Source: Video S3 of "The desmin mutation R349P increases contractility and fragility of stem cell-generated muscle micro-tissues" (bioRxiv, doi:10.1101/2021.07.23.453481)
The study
The authors grow three-dimensional muscle micro-tissues from satellite cells (muscle stem cells) of wild-type mice and of mice heterozygous for the desmin mutation R349P. The cells are embedded in a collagen-I/Matrigel gel around two flexible PDMS pillars, and contractile force is read from pillar bending. Tissues are stimulated electrically and compared in shape and mechanics.

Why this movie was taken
It belongs to the tetanic stimulation experiment. The text indicates a heterozygous R349P tissue; its age and the exact moments when stimulation starts and stops are not given. Tetanic stimulation means 100 Hz trains of biphasic 5 ms pulses (±10 V/cm) for several seconds; single twitches are paced at 1 Hz. Single bright-field view, greyscale, no fluorescent marker. The two large round objects are the pillars (500 µm diameter, 1.8 mm apart centre to centre), with the tissue around and between them. Printed clock 0:00:00 to 0:00:10, read as about 10 s over 300 frames. Scale bar 250 µm.

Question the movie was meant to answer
How do the tissue and its attachments to the pillars behave over a recording with tetanic stimulation?

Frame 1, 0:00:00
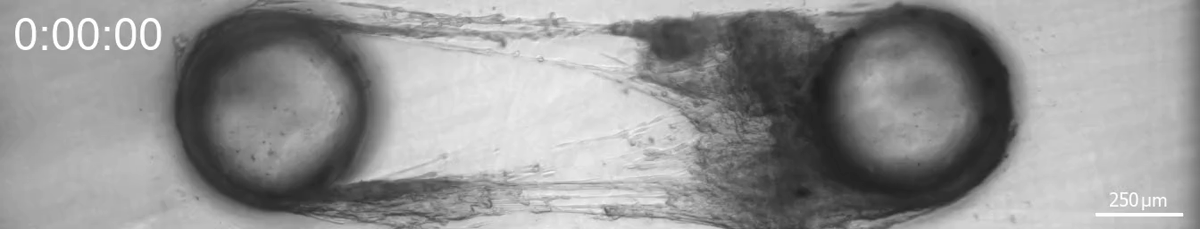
This muscle micro-tissue consists of myotubes, fused from satellite cells, in a collagen-I/Matrigel gel anchored to two elastic pillars. Normally an electric pulse depolarises the myotubes, the sarcoplasmic reticulum releases calcium, and myosin pulls on actin. The gel and cell-matrix adhesions pass that force to the pillars, which bend inward. At 100 Hz, calcium cannot be cleared between pulses, so twitches fuse into a sustained tetanus, the heaviest load the attachments face. Desmin filaments tie neighbouring Z-discs together and to the membrane at costameres; R349P desmin is known to disturb this network, so tetanus tests whether the tissue can carry its own force.

The tissue is already badly asymmetric. Most of its dense, light-blocking mass is heaped against one pillar, and only two thin lateral bundles run to the other, leaving the middle nearly empty. The close-up shows the mass ending in a ragged, concave edge that frays into fine strands, probably myotubes and stretched matrix. Earlier tearing or progressive compaction could explain this; one frame cannot say which. The pillars stand about 1.8 mm apart, near their nominal spacing, so little resting tension is evident. Any force between them must pass through those slender bundles. Whether stimulation has begun cannot be told.

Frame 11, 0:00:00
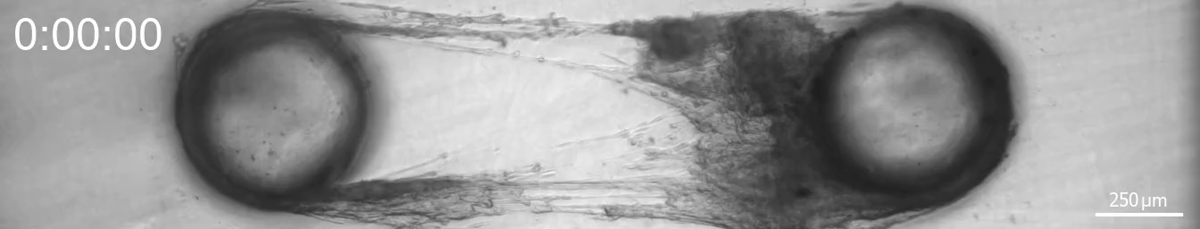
The tissue is mechanically quiet over this interval, roughly the first third of a second. Neither pillar bends, and the lateral bundles, the frayed edge of the dense mass and a fine strand near the emptier pillar all hold their positions, so no attachment is slipping yet.

Skeletal muscle tetanus usually builds within a few hundred milliseconds, so an onset here should have begun to shorten the myotubes and draw the pillars inward. Most likely the pulses have not started and the myotubes are at rest, with cytosolic calcium low and few myosin cross-bridges engaged. Two alternatives remain: a tetanus already held at a plateau, which would also look still, or myotubes too weak or too poorly coupled to move the pillars. The near-nominal pillar spacing argues against a strong plateau, but not a weak one. These frames serve as the baseline for judging later movement.

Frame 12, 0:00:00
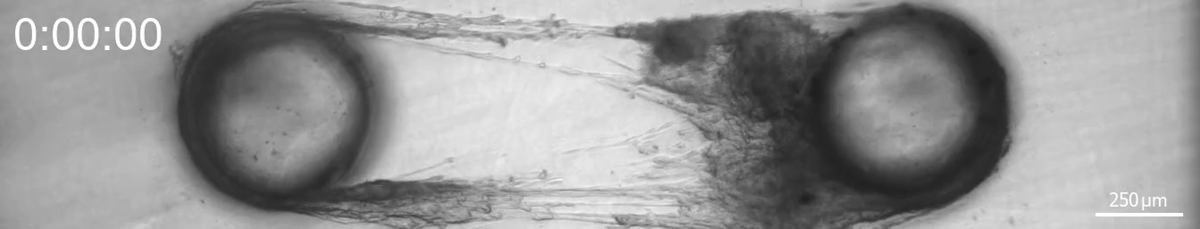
The myotubes are now contracting, and force is reaching both attachments. The pillar with the thin bundles leans toward its partner by roughly 10 µm, with specks on its face shifting along with its rim, and the opposite pillar leans inward by a similar or slightly larger amount. This happens within the clock's first second, fast enough to fit electrically triggered calcium release and cross-bridge cycling rather than slow gel remodelling.

The dense mass does much of the shortening: its frayed edge draws back toward its own pillar while that pillar moves the other way. The slender lateral bundles are therefore probably being stretched in series, passing force on while absorbing some of the shortening. They stay continuous. The tissue wrapped around the far side of the dense mass's pillar, however, slides some 40 µm along the rim toward the lateral bundle beside the fine strand, although the pillar itself only leans inward. The grip there is therefore loose: the wrap is probably pulled round the pillar like a sling.

The earlier baseline was thus rest, not a held plateau, and the myotubes are coupled to both pillars. Whether this is a twitch or the rise of a tetanus depends on whether the bend is held.

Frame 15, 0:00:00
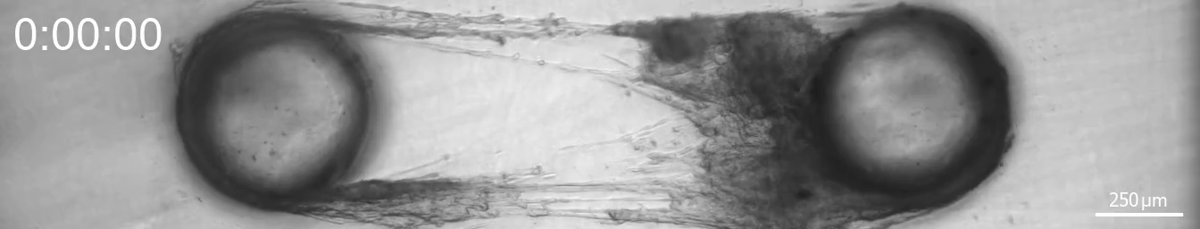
The contraction is already letting go, which so far makes it look like a twitch rather than a rising tetanus. The myotubes hold or slightly deepen the pull for about one frame. Both pillars then spring outward together, the thinly attached one by several micrometres and its partner by roughly 10 µm, while the frayed edge of the dense mass slides back toward the empty middle as the mass lengthens.

This peak and reversal take only about a tenth of a second. Calcium is probably being pumped back into the sarcoplasmic reticulum by SERCA, so cross-bridges detach and the bent PDMS re-extends the tissue. Sudden rupture could also release the pillars, but it should part a bundle or leave the mass retracted. Instead the bundles stay continuous and the edge recoils toward its resting place, which favours active relaxation with the attachments intact.

At 100 Hz, pulses would normally prevent this fall, so the train has probably not started. A later contraction could still follow.

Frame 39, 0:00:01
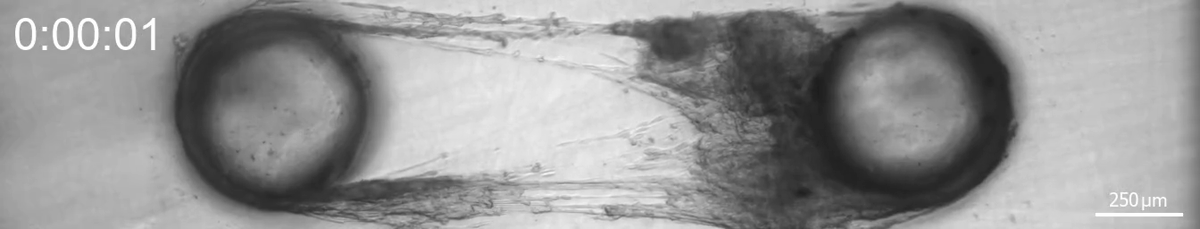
The twitch has finished and the tissue is at rest again. In the first 0.2 s or so, both pillars move out by roughly another 4-5 µm, while the dense mass lengthens a little further toward the empty middle. The tissue wrapped round the dense mass's pillar slides back along the rim to about its starting place. Everything then holds still for about two-thirds of a second.

The slowing return fits the last cross-bridges detaching as cytosolic calcium falls, with the elastic PDMS pulling the myotubes back to length. The lateral bundles and the fine strand beside the thinly attached pillar remain in place and the wrap's slide has reversed, so this load caused no visible tear or lasting slip, and rupture becomes less likely as the cause of the fall.

The quiet period also argues against a 100 Hz train, which would keep calcium high. One twitch cannot separate 1 Hz pacing from spontaneous firing; pacing predicts another twitch about a second after the first, which would be due around now.

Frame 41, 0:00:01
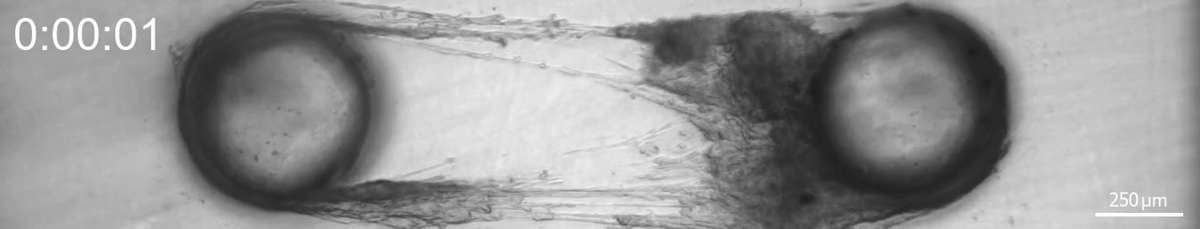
The myotubes are contracting again, about a second after the first twitch began, as 1 Hz pacing predicted. That makes electrical pacing more likely than spontaneous firing, though two beats cannot establish a rhythm.

Over roughly 0.07 s, shortening starts faintly and then speeds up. The thinly attached pillar leans inward by about 11 µm and its partner by about 13 µm, close to the first twitch, while the frayed edge of the dense mass draws back toward its own pillar. This acceleration fits a fresh calcium release recruiting cross-bridges, with force building as slack and elastic elements are taken up.

The dense mass again appears to be the main motor, and the thin lateral bundles probably stretch as they transmit its pull. Both bundles remain continuous. The wrap on the dense mass's pillar again slides along the rim, by roughly 50 µm, so its loose grip is a repeatable, so far elastic, part of each beat. The first twitch left the tissue still able to contract and load both pillars. Whether this is another twitch or the start of a tetanus depends on whether it relaxes.

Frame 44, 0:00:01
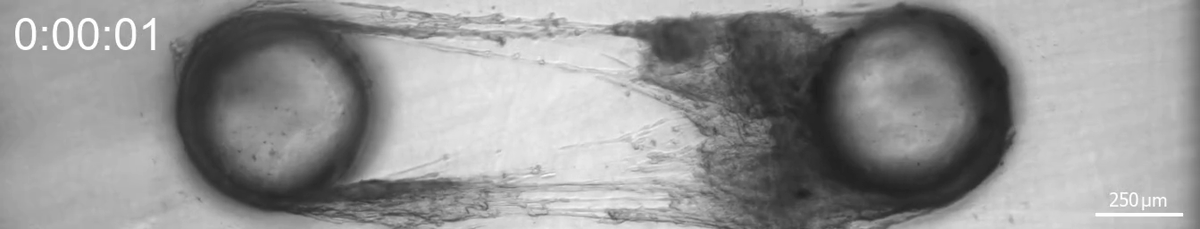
The second contraction is also a twitch. After about one frame near peak, the myotubes relax over the next two. The thinly attached pillar springs outward by roughly 7 µm and its partner by about 10 µm, while the dense mass re-extends and its frayed edge slides back toward the empty middle.

Most of the recoil comes early, then slows for the thinly attached pillar, much as after the first twitch. This matching time course suggests that SERCA can still clear one pulse's calcium and that the PDMS still pulls the myotubes back to length, with no sign of prolonged relaxation or contracture. A 100 Hz train should have sustained the pull, so tetanus has probably not begun, and 1 Hz pacing remains the best reading.

The lateral bundles stay continuous and the mass recoils with the pillars, so its coupling to both survives this second load. Single twitches leave open whether it can survive a tetanus.

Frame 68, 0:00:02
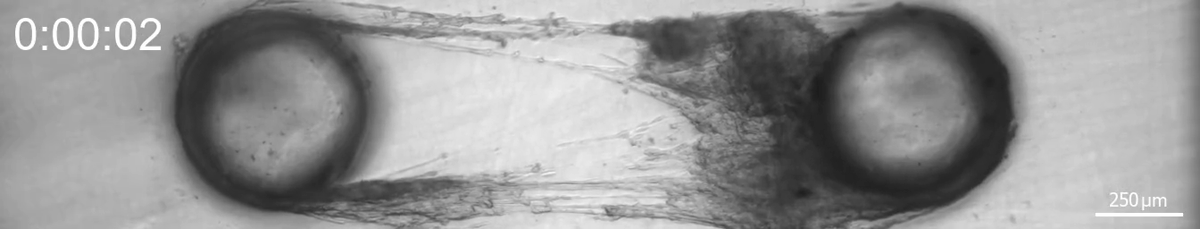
The second twitch has finished relaxing, and the tissue is back at rest. Early in the interval both pillars move out by about 4 µm, while the dense mass lengthens slightly and its wrap slides back along the pillar rim. Both pillars then hold still for about two-thirds of a second. This final slow recoil closely matches the first twitch's, suggesting that the myotubes again clear their calcium and release their cross-bridges, letting the PDMS restore their length.

The long quiet phase rules out an effective 100 Hz tetanus here, since fused contraction would keep the pillars bent. It fits the gap between 1 Hz pulses, and a third twitch should come about now if pacing continues.

The lateral bundles remain continuous, and the strand beside the thinly attached pillar stays in place. Two loading cycles have therefore caused no visible tear or lasting slip, although molecular damage at costameres or Z-discs would be invisible in bright field.

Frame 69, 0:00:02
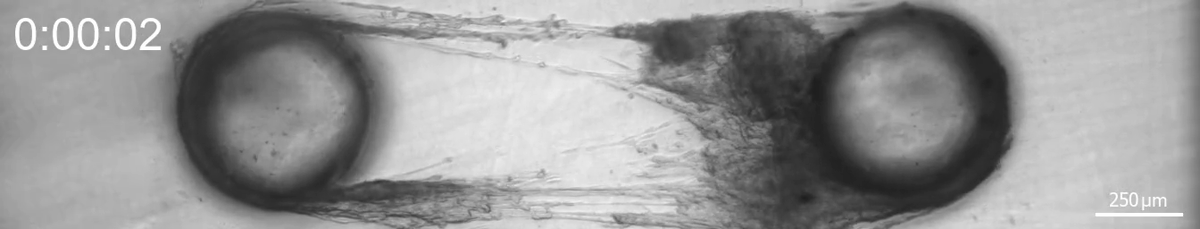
The myotubes are contracting a third time, close to when 1 Hz pacing predicted. Three similarly spaced beats strengthen the case for electrical pacing, although a regular spontaneous rhythm is not strictly excluded.

The thinly attached pillar leans inward by roughly 8-9 µm, the specks on its face travelling with its rim, and its partner bends toward it by a similar amount. The dense mass again shortens most, drawing its frayed edge back by perhaps 25 µm, and the wrap on its pillar starts to slide along the rim as in the twitches. This resembles the rise of the earlier beats, so two loading cycles have not visibly weakened calcium release, cross-bridge force or its transmission to the pillars.

The fine strand beside the thinly attached pillar now lies closer to the neighbouring lateral bundle, probably dragged by it rather than torn free. Both bundles remain continuous. A tetanus could begin just like this, so only a pull that holds or climbs beyond this twitch-sized bend would reveal one.

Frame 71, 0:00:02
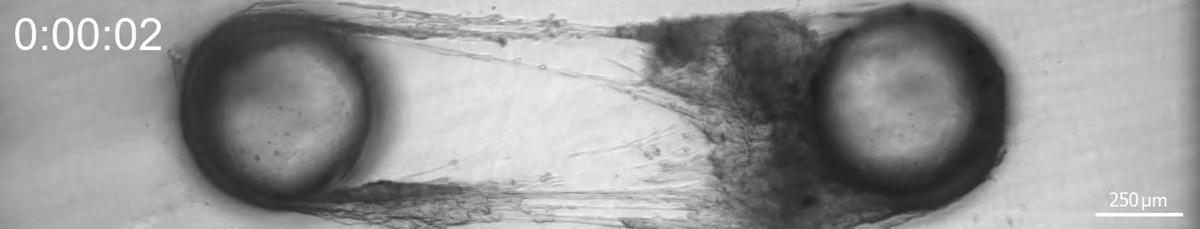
The myotubes are still building force, and the third contraction shows no sign of letting go. The thinly attached pillar leans in by about 4 µm and then 2 µm more, its surface specks moving with it. Its partner bends inward by perhaps another 10 µm, mostly in the first step. The dense mass keeps shortening, its frayed edge drawing back by roughly 15-20 µm before almost stopping.

Added to the earlier rise, this pull is larger than either twitch, whose peak lasted about one frame. That is the first hint that closely spaced pulses may be summing: calcium released again before SERCA clears it would keep recruiting cross-bridges. The slowing rise could instead be the crest of a stronger twitch, so a tetanus still needs a sustained hold.

Both lateral bundles stay continuous under this higher load. The wrap on the dense mass's pillar has now slid further round the rim than in either twitch, to roughly 70 µm from rest, so its grip is being tested hardest, but since both pillars still move toward each other, neither attachment has failed.

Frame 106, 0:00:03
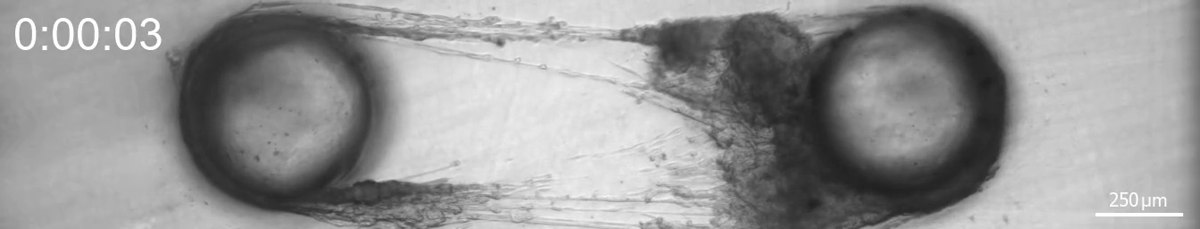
The myotubes are now in a sustained tetanus, and the tissue is breaking under it. Both pillars bend slightly further for about 0.2 s, far past the twitch peak's single frame, so rapid pulses are evidently outpacing SERCA and the hint of summation is confirmed. The combined bend peaks near 30 µm, about 1.6 times a twitch, but after roughly half a second the pillars begin to straighten, in places in small steps, and they have lost about a sixth of that peak by the end of the interval.

The cause is probably in the lateral bundle beside the bulb-tipped strand. About a third of a second in, one strand shows a blunt free end. Around 0.6 s a second bulb-headed end appears and runs back toward the dense mass, roughly 65 µm in the first 0.07 s and more than 200 µm in all, before curling up. Meanwhile the crinkled tissue on the other side of the gap withdraws about 70 µm toward the thinly attached pillar. Ends recoiling in opposite directions, while force falls, are best explained by individual myotubes or matrix strands rupturing, rather than by strands going slack.

The wrap on the dense mass's pillar slides about another 40 µm round the rim, mostly early, then slows, so grip loss may contribute. Thin threads in the torn bundle and the whole opposite bundle still hold.

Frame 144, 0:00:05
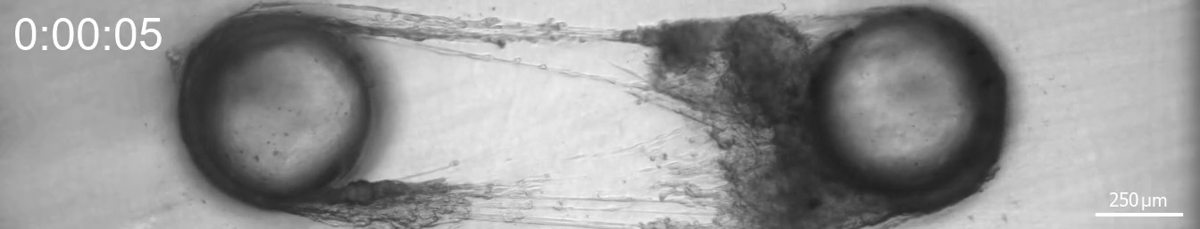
The myotubes keep the tetanus going for more than another second, but the pull on the pillars keeps falling. Each pillar straightens by a further 2-3 µm, fastest early on, so roughly 30% of the peak bend is now gone. Calcium and cross-bridge cycling are still evidently high, because a twitch here collapses within about 0.15 s; the slow loss fits failing links better than relaxation, though some fatigue cannot be excluded.

More of the bundle beside the bulb-tipped strand gives way. Early in the interval another strand end draws back about 40 µm toward the thinly attached pillar within about 0.25 s, joining the dense, crinkled tissue there, which itself withdraws some 20 µm and slows. The curled strand on the opposite side edges nearly 40 µm toward the dense mass, so the gap widens from both sides. It leaves a blunter stump, with only fine, fairly straight threads spanning the gap.

Myotubes shortening within the stump may add to this, but strands pulling apart in both directions favour rupture. The opposite bundle and the remaining threads probably carry what load is left. Poor desmin anchoring could favour such yielding: in earlier work, fibre bundles from R349P mice ruptured more readily when stretched [PMC5431221]. This movie alone cannot show that. Neither pillar attachment has been lost.

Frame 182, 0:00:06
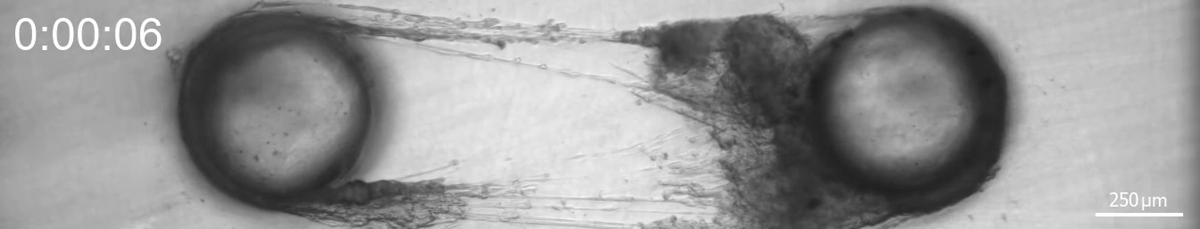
The myotubes are still in tetanus, now about four seconds long. Both pillars remain bent and straighten by only a micrometre or two, much less than in the previous second, so calcium is evidently still high enough to keep cross-bridges cycling while the loss of force levels off.

The yielding bundle is settling. Its dense stump draws back about another 10 µm toward the thinly attached pillar, and the frayed strands beyond it edge the same way, while the curled strand on the far side creeps a similar distance toward the dense mass. The nearby bulb-tipped strand shifts only a few micrometres, roughly as far as its pillar, so this is local creep rather than movement of the whole attachment. The weakest links have probably already parted, and load has passed to the fine threads and the opposite bundle, which remains continuous. Along the concave edge of the dense mass, one thin strand end has begun to fold back, so a little tissue may be letting go there too.

Shortening of myotubes in the stump may still contribute. When stimulation stops, re-extension of the stump would favour shortening, while a persistent gap would favour permanent damage.

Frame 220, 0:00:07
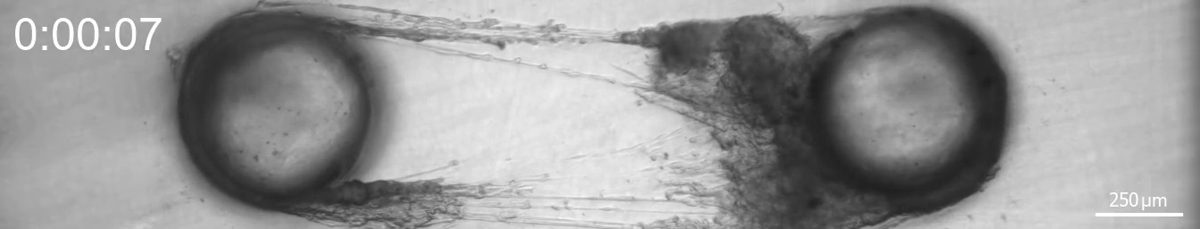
The myotubes hold the tetanus for more than another second, about five and a half in all. Both pillars stay bent, straightening by only about a micrometre each, and the tissue tag on the outer side of the thinly attached pillar keeps its place at the rim. Calcium and cross-bridge cycling are therefore evidently still sustained. The small continuing loss of bend could come from creep, from slight fatigue, or from both.

The yielding bundle keeps creeping, but slowly: its stump and frayed strands shift by somewhat less than 10 µm, while the fine threads and the opposite bundle remain continuous. The thin strand end at the concave edge of the dense mass also draws back a little further. The tissue is approaching a mechanical balance in which the surviving links carry a reduced load without a new rupture. This favours a burst of early failure followed by decelerating creep over runaway tearing. Whether the gap would close again on relaxation remains untested.

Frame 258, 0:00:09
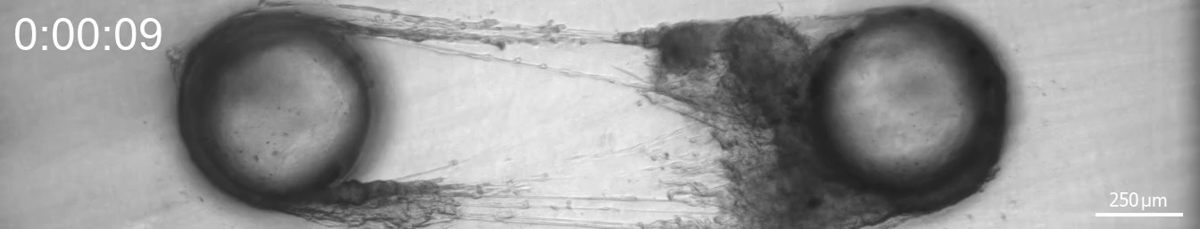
The myotubes hold the tetanus for more than another second, nearly seven in all, without anything like a twitch's relaxation. Each pillar straightens by no more than a micrometre or two, and the frayed edge of the dense mass does not slide back. Calcium and cross-bridge cycling are evidently still sustained, although the bend that remains is only about as large as a single twitch produced, well below the tetanus's early peak.

The yielding bundle also nearly holds. Its dense stump and crumpled strands creep by about 7 µm, while the fine threads beyond them and the opposite bundle stay continuous. The tissue tag on the thinly attached pillar's outer side remains at the rim, and the wrap on the other pillar has stopped sliding, so neither attachment shows clear slip now.

This strengthens the case for early rupture followed by a slowly creeping load path through the surviving links, rather than runaway failure. The tetanus has lost the force advantage it first had over a twitch, probably because fewer strands now transmit it. Without relaxation, how much of the gap is permanent cannot be told.

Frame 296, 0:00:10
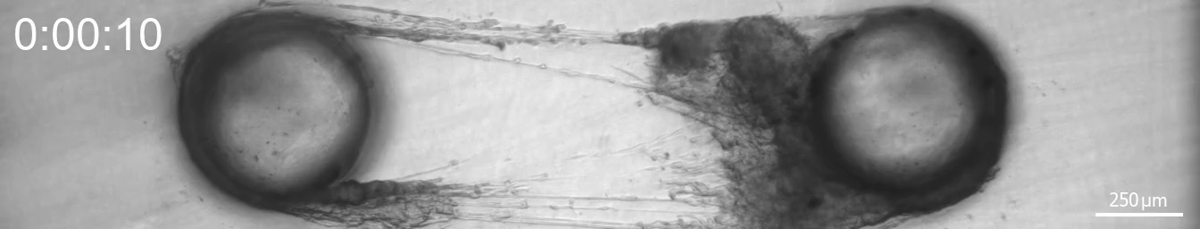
The myotubes are still holding the tetanus, now a little over eight seconds long, and little changes over this last second or so. Both pillars stay bent to within about a micrometre, and the frayed edge of the dense mass keeps its place. The stump still creeps about 6 µm toward the thinly attached pillar, and a thin strand at the concave edge folds back slightly further, but the fine threads and the opposite bundle do not part. The surviving links are therefore carrying a nearly steady, reduced load.

Continued stimulation is the likeliest reason for the sustained bend, but it is not proven, because a contracture, with calcium or cross-bridges slow to clear after the pulses end, would look the same.

As this recording closes, no relaxation has been seen. Both pillar attachments have survived the tetanus, though the wrap slid on one of them, while strands in one bundle ruptured early and the bend fell by roughly 40% from its peak. Whether that loss is permanent, or due to R349P desmin, remains open without recovery and a matched wild-type comparison.

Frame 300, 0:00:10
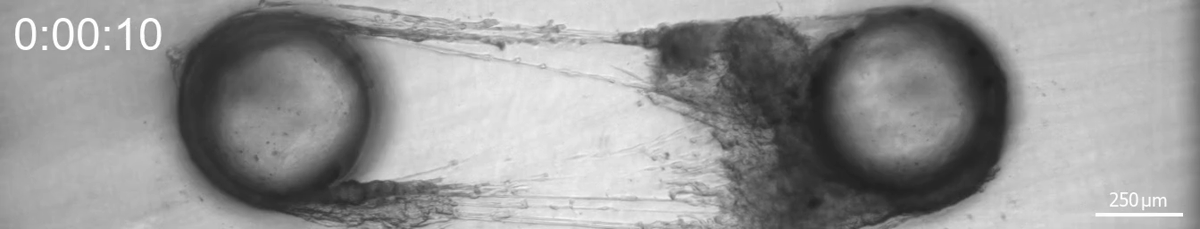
The myotubes are still holding the tetanus when the recording ends, and nothing moves over these last few frames, about a tenth of a second. Specks on the face of the pillar beside the dense mass stay in place, so that pillar neither straightens nor bends further. The stump, its fine threads and the opposite bundle also hold still.

A twitch here fell away in about this time, so the stillness shows that the tetanus has not been released, though too little time passes to add evidence on fatigue or slow creep. Cross-bridges are evidently still engaged, probably under continuing stimulation, and the surviving links still balance the pull of the bent PDMS. Both pillar attachments last to the end, while how far the torn bundle could recover remains untested.

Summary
Electrical pulses trigger calcium release in the myotubes, myosin pulls on actin, and the matrix passes the force to two elastic pillars. At the start this tissue is already lopsided: a dense contractile mass sits against one pillar, linked to the other by two thin lateral bundles. Two twitches about a second apart (clock 0-2 s) close the gap between the pillars by about 18 µm, and each relaxes within a few tenths of a second, as expected when SERCA clears calcium and the PDMS recoils. A third contraction, late in second 2, climbs to about 30 µm and is not released. It is probably the tetanus, held for just over eight seconds to the end. From the late part of second 2, within about a third of a second of its onset, strands in one bundle come apart. One free end recoils more than 200 µm toward the dense mass, while crinkled tissue withdraws toward the thinly attached pillar as a stump, leaving fine threads across the gap. Most of this happens by about 4 s; creep then slows but does not quite stop. The pillars straighten meanwhile, so roughly 40% of the peak bend is lost, fastest during the rupture, and the final bend is only twitch-sized.

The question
The movie answers this partly. Both pillars remain loaded from 0:00:02 to 0:00:10, so neither attachment fails completely, but one is loose: tissue wrapping the far side of the dense mass's pillar slides about 50 µm along the rim in each twitch and returns, then about 100 µm in the tetanus and stays there. The tissue comes through two twitches looking unchanged (compare 0:00:00 and 0:00:01), but under tetanus individual strands of one bundle rupture (0:00:02 versus 0:00:04) and force falls. The opposite bundle and the surviving threads carry the rest. In the companion Video S1, an intact tissue that is presumably wild-type, the tetanic bend falls only about 7% over some 4.5 s and the wrap does not slide. That fits a mutant weakness, but single tissues cannot show that R349P desmin is the cause, and no recovery is recorded here.

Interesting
1. Force loss that tracks rupture. The bend starts to fall about when strands part, so structural failure, more than fatigue, probably limits this tetanus. The timing is clear; the cause is moderately likely, since creep and fatigue also lower force. Calcium imaging with labelled membranes or matrix, recorded through recovery, would separate them.

2. A normal-looking tetanus at first. Its peak is about 1.6 times a twitch, close to the ratio in Videos S1 and S2, so summation itself seems intact and the defect may lie in bearing the load. Confidence is low with one tissue per movie. Force-frequency curves in matched tissues would test this. In other work, R349P fibre bundles were more prone to rupture on stretch [PMC5431221].

3. A slipping wrap on a lopsided mass. One end may have torn or slid earlier, letting tissue compact at the other pillar, so the tetanus could be extending an old failure. The asymmetry and the sliding are certain; their history is a guess. Time-lapse from casting, plus tests with contraction blocked or pillars made more adhesive, would tell whether myotubes, matrix or pillar grip fails first.

